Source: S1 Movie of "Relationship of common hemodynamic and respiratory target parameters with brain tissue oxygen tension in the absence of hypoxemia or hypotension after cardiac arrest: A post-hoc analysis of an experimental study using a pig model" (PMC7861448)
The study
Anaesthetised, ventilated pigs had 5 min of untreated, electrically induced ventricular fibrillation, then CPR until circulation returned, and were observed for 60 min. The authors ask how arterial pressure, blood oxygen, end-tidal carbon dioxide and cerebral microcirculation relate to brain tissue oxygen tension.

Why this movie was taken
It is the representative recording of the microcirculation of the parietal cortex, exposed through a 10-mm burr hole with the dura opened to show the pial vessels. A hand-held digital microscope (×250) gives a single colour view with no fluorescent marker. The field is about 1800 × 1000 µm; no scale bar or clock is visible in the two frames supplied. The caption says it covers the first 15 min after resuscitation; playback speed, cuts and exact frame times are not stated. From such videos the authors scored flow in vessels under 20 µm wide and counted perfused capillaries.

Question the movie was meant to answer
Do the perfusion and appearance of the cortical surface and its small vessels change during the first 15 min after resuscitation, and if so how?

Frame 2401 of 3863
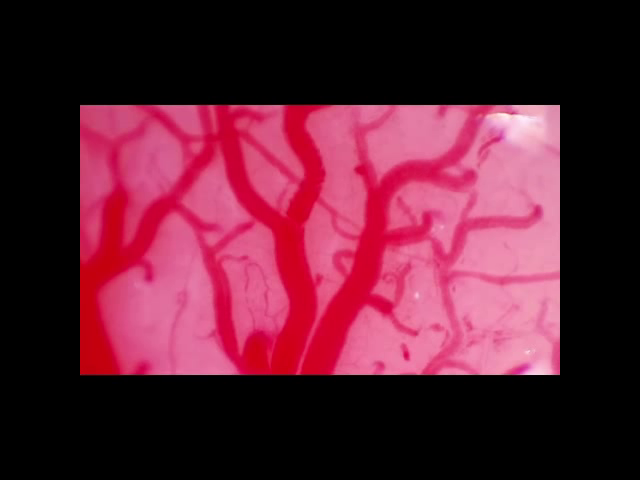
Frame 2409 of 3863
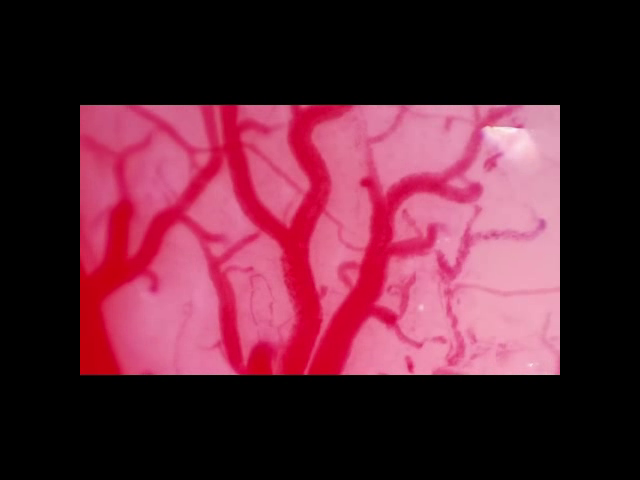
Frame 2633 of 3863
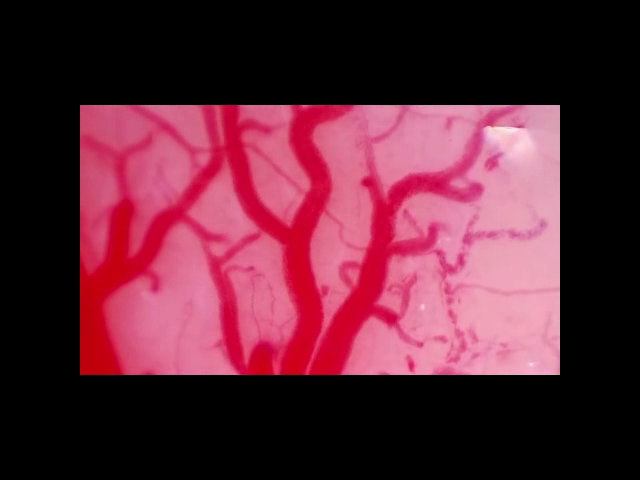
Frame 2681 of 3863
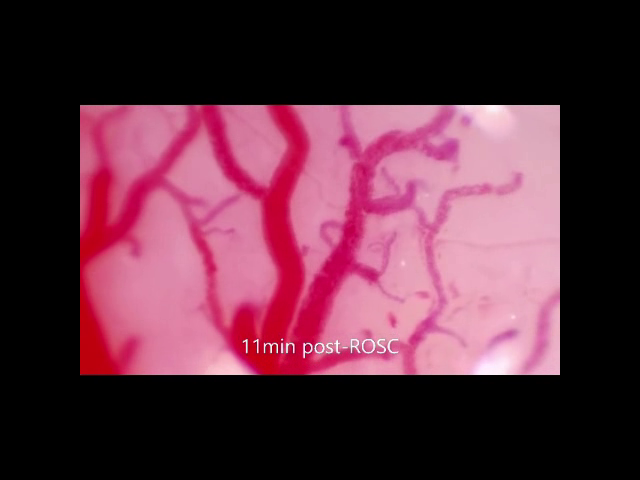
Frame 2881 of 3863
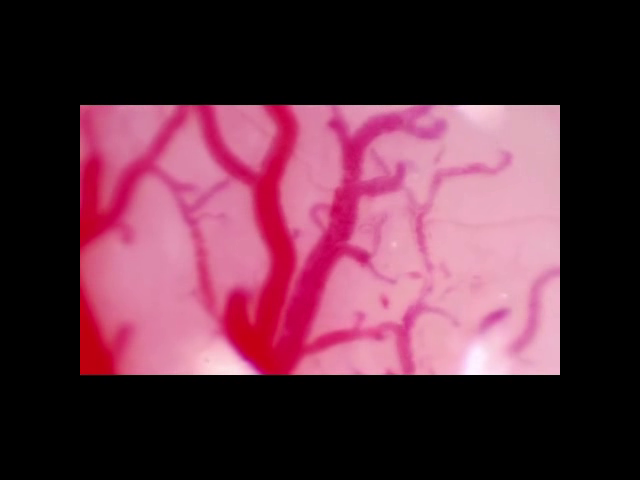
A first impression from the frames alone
Arteriolar red-cell columns collapse between the 9- and 11-minute clips while the large veins stay filled. Seen: both thin vessels are sharp and continuous at 9 min, about a quarter narrower and paler across the 9-to-10-minute cut, and barely traceable at 11 min, while the middle trunk stays full. Defocus would widen them, so the narrowing is real. Known: delayed hypoperfusion after arrest is usually described later and as more gradual. Inference: an abrupt early change could be a pressure fall as resuscitation adrenaline wears off, active constriction, or a constrictive response to spreading depolarisation in injured cortex. It could also be pressure from the hand-held microscope. The later events in the film follow this step.

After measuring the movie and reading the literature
Small brain-surface vessels thin minutes after resuscitation
In one resuscitated pig, two thin brain-surface vessels, probably small arteries, narrowed and paled sharply between the 9- and 10-minute clips and were almost invisible at 11 minutes while the largest central vein looked full; a nearby small vein paled about as much.

What could not be tested comes first. The movie shows one pig, there is no second recording, the vessel wall is invisible, flow direction was not measurable, and this animal's pressure trace was not available. 'Arteriole' and 'constriction' are therefore inferences.

The step itself is real. I registered the clips and measured green-channel profiles. In three of three stretches, from two thin vessels, the red-cell column narrowed between the 9- and 10-minute clips to 0.74-0.89 of its width, and its absorbance fell to 0.22-0.43. At 11 minutes both vessels were nearly invisible, and they stayed faint to 15 minutes. Blurring does not narrow them. A small presumed venule in the same field barely changed at that cut, and did not narrow when it later lost half its absorbance.

Several parts of the first account do not hold. The fading starts by 8 minutes. With about 240 frames shown per labelled minute, 'abrupt' is not established. It is not confined to arterioles: a small right-hand presumed venule lost as much absorbance and width, and in an unselected map the steep loss appears in 8 of 29 measurable segments, not all of them the named vessels. Only the middle trunk stays full; the right trunk and left branch are granular by 11 minutes.

I also considered that arterioles fade first. Against two presumed venules this held in three of three stretches, but in the unselected map one stretch was level with a venule, and other segments also faded early. I keep it only as a suggestion.

The microscope is an unlikely main cause: a larger reframing earlier changed nothing, the first drop came without a shift, and moving the view back restored nothing. Pressing without sideways movement remains untested. A pressure fall is unlikely on group evidence: median arterial pressure in the ten pigs was about 120-130 mmHg in this window and none was hypotensive.

The best explanation is constriction and underfilling of arterioles as early hyperaemia ends. Absorbance fell more than width predicts, so dilution of red cells contributes and could, with a thicker plasma layer, be the whole cause.

The paper reports the general event, pallor with falling flow index and capillary number, but not arterioles. The same group later measured pial arterioles with the same microscope, from 30 minutes, and attributes hypoperfusion to constriction. Two close papers could not be opened. What is left is an earlier example, in one pig, of a known process.

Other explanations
Red-cell dilution or a thicker plasma layer with unchanged wall, as sole cause: about 20-25%. For: OD falls more than width squared; V1 narrowed when it emptied. Against: V2 lost OD without narrowing. Not excluded.

Systemic pressure fall as adrenaline wears off: about 5%. Against: group MAP plateau and stated absence of hypotension. This pig's trace not seen.

Probe pressure, reframing, focus or exposure as main cause: about 5-8%. Against: a 37x21 px reframing at frame 246 left all five vessels at x0.94-0.99; the 7-8 min cut had no shift (0, 0.5 px) yet the arterioles dropped; a 70x20 px return at 3116 restored nothing in them; blur does not narrow. For: the 9-10 cut did include an 11.5x6 px shift and a background rise (B 142 to 164). Pressure without sideways shift is untested.

Spreading depolarisation with inverse coupling: about 5%. Right-sided vessels change before some left-sided ones, but there is no electrical record and lighting and framing are uneven.

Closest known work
Nearest opened: PMC11778705 (selected passages). Same: pig arrest, same microscope model and field, pial arteriole diameter and flow index; saline group about 88% of baseline at 38 min after ROSC, MFI about 42% at 35 min; it cites pial arteriole constriction as responsible for post-arrest hypoperfusion. Differs: 14-min arrest, closed window, post-arrest diameters only from 30 min (103-118% before treatment). Left as new: narrowed columns already at 10 min, in one pig.

PMC9730607 (opened): rabbit pial arterioles after 15 min ischaemia; authors cite earlier work with temporary dilation then constriction; in the control group here constriction was significant at 120 min.

PMC8198967 (opened): pig, same microscope; raised capillary count for the first 10 min; no arteriole diameters in passages read.

PMC5561008 (opened): review; hyperaemia 5-30 min, then hypoperfusion, also given as starting at 15-60 min.

PMC6219610 (opened): rabbit ultrasound; transient hyperaemia within 20 min.

PMC6501505 (Li et al.) and PMC9238727 (Lee et al.): tried, not in the open collection; may already hold the early arteriolar time course.

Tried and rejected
Arteriole-first sequence as a headline: after an unselected map of 54 segments (29 unsaturated) it was demoted. That map is noisy: the 7/6 min ratio has SD 0.18 over all segments, inflated by saturated and trunk-edge segments; 13 of 25 saturated segments also read below x0.85 and are not interpretable. Colour ratio as an arteriole test: dominated by path length and faintness. Upper-left and upper-right hand-placed profiles: unusable. First-pass trunk widths: window too narrow, redone. Granule correlation in V1 fell from 0.79 to 0.29 at 10 min, which suggests moving cells, but with every seventh frame no speed or direction is claimed. Slow OD rises in late clips (about x1.4-2 at 13-14 min): clips too short to call vasomotion.

